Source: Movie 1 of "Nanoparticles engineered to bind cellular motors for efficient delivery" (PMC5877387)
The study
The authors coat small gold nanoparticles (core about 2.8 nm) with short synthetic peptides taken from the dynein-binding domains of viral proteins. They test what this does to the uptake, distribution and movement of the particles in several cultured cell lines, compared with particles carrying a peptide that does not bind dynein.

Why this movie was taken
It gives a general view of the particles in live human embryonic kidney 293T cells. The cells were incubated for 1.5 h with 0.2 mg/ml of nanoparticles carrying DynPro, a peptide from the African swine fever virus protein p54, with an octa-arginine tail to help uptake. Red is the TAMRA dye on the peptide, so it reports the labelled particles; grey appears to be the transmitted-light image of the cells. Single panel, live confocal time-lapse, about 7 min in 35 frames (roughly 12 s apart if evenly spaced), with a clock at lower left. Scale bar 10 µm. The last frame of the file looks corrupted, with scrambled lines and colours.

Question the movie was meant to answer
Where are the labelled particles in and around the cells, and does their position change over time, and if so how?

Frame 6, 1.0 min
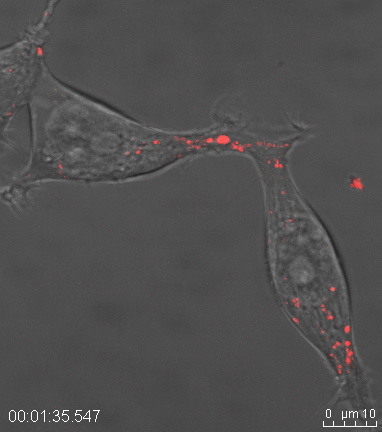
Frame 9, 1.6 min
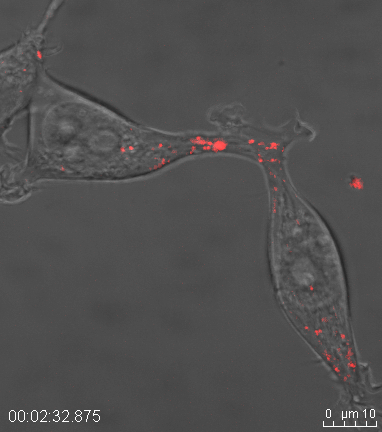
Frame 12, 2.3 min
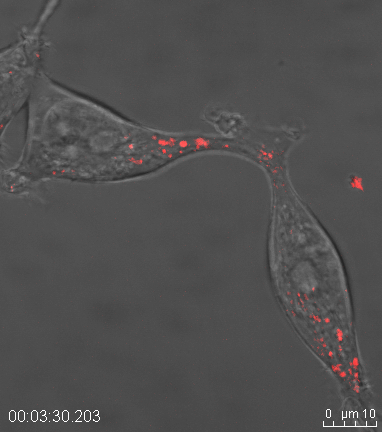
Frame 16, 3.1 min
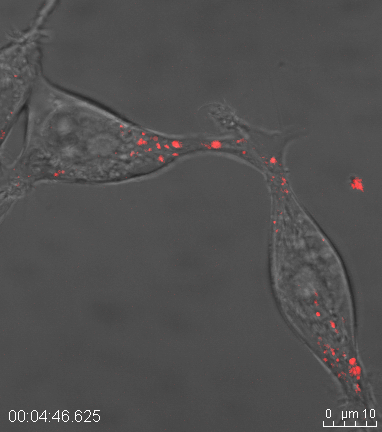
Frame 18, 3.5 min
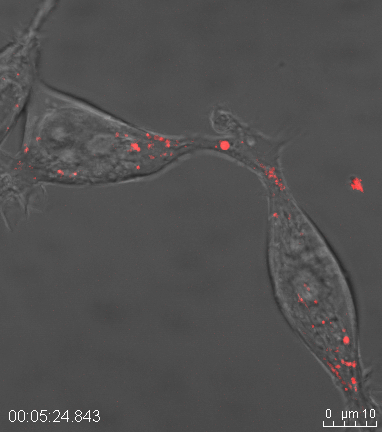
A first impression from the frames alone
No boundary is visible between the two cells, and cargo and a vesicle appear to pass the bend. Seen: early on, TAMRA spots extend past the bend to the far tip of the process. From about frame 5 to 9 that tip empties while a curved file of spots leads into the neck. From frame 18 to 22 an unlabelled round vesicle also goes round the bend into the neck. The T-shaped junction becomes one smooth, curved, narrowing tube, and no wall or midbody is visible across it. Inference: the two nuclei may share cytoplasm, as in late daughters joined by a bridge, a binucleate cell or a wide intercellular connection. If so, 'toward one nucleus' is also 'away from the other', and bidirectional traffic could partly reflect competition between two microtubule-organising centres. Overlapping cell edges could look the same in transmitted light.

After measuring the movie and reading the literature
Two touching cells may only look joined
In one pair of cultured kidney cells no wall can be made out where they meet, but this one movie shows neither that they share contents nor that labelled particles cross, because particles on the far side show no net increase over the movie and a membrane cannot be told from ordinary cell texture.

What is missing comes first. No membrane dye, z-stack, photoactivated marker or separate donor label exists for this movie, and it holds one junction. Neither shared cytoplasm nor overlap of two cells can be proved from it.

Two HEK293T cells meet where the process of one reaches the neck of the other. The first reader saw no wall, a file of particles turning into the neck and a clear vesicle following, and suggested shared cytoplasm.

Much of the description holds. The clock gives 19.1 s per frame and 25 usable frames. Particles fill the tip, leave, return briefly in frames 8-9 and are gone by frame 13, while the tip retracts. A curved file reaches the bend in frames 5-10. A bright body moves 6.3 µm from the foot of a ruffle to the mouth of the neck in frames 17-22, then nearly stops; the bend moves the same way.

Passage between cells is not established. Along the bend red divides into two diverging groups. A strip between them falls from 114-213 pixels in frames 1-5 to 0-13 in frames 10-15, then holds 1-39. Total red on the second cell's side shows no clear rise over the movie in 12 of 12 combinations of cut and threshold. Against this, red in bend and neck rises from frame 10 on in 12 of 12, and the whole far side drifts up, clearly in 1 of 12. Redistribution within the second cell could explain that, but so could transfer. The second cell carries label from frame 1, and no single crossing could be counted.

The boundary is also open. By eye, a particle-rich band lies across a flat fan from the second cell, and later a ruffle-tipped band runs into that neck with oblique internal lines. When tested, the line stood out from ordinary cell texture in only 4 of 25 frames, two of them with the vesicle on or near it. I therefore put overlap with retraction at 50%, transfer at 27%, and a sister bridge or binucleate cell at 14%. Ruffles are known to make macropinosomes, an ordinary but untested origin for the vesicle.

The authors already claim transfer to the neighbour in this movie's legend and show what looks like the same pair in Fig. 3b under another peptide's name. I found no membrane marker or measured transfer for it in the figures or the text read. Particle exchange between kidney cells is known from separately labelled populations, and open and closed contacts can look alike by light microscopy. What remains is a caution about one pair of cells, not a new phenomenon.

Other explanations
1. Real transfer of some labelled vesicles through an open contact or local fusion, as the authors state (0.27). For: curved file in frames 5-8; bend-and-neck rise after frame 10. Against: no net far-side rise over the whole movie, cell 2 pre-loaded. Seen crossings counted: 0.
2. Sister cells sharing cytoplasm through a late bridge, or one binucleate cell (0.14). For: smooth tube, no wall demonstrated. Against: no midbody seen; the junction starts about 8 µm wide with two ruffling corners and a free tip (inference). Not excluded.
3. Release and re-uptake, or engulfment of a protrusion (0.06). The pixels do not separate it from 1.
4. Pure artefact of drift, bleaching or splicing (0.03). Against: stable debris, no repeats. Red is saturated, so areas are approximate, and the fall on the left (439 to 235 px) may include loss of focus.
Competition between two microtubule-organising centres: untested, no tubulin signal.

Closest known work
Nearest: PMC5877387 (source, opened): the same movie and the same claim of transfer. Left as new: only the measured caution for this one pair (no net far-side rise, cargo split, pre-loaded recipient), not a new phenomenon.
PMC3124493 (opened in passages): quantum-dot vesicles exchanged between human renal epithelial cells, 67.5% double-positive after co-culture. Same: particles passing between kidney cells. Differs: separately labelled populations, TNT-like tubes, and no exchange traceable within 30 s-5 min of viewing.
PMC6341166 (opened in passages): connections that look alike in fluorescence can be open- or close-ended. Same question of continuity; differs: thin neuronal nanotubes.
PMC8355319 (opened in passages): ruffles collide to form macropinosomes of varied size. Differs: macrophages; inward travel not found in the passages returned.
Not opened, abstract only: PMC6920177 (liposomes through nanotubes), PMC6174351 (midbody bridges), PMC3861458 (dynein-peptide particles in fly oocytes).

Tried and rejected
Boundary line test: not above in-cell texture in 21 of 25 frames, so the oblique lines seen by eye are not used as proof of two membranes. Linking single spots across the bend: not possible at 19 s per frame. Texture profiles across the junction: no single membrane line. Neck-only red sum (3807 to 11521) as evidence of transfer: not used, since the whole far side shows no net rise, although the late rise in bend and neck is robust (12 of 12). First debris box missed the object, corrected in a check. Cluster centroid admits edge spots and the automatic left-edge mask includes the process, so only the right edge was used.

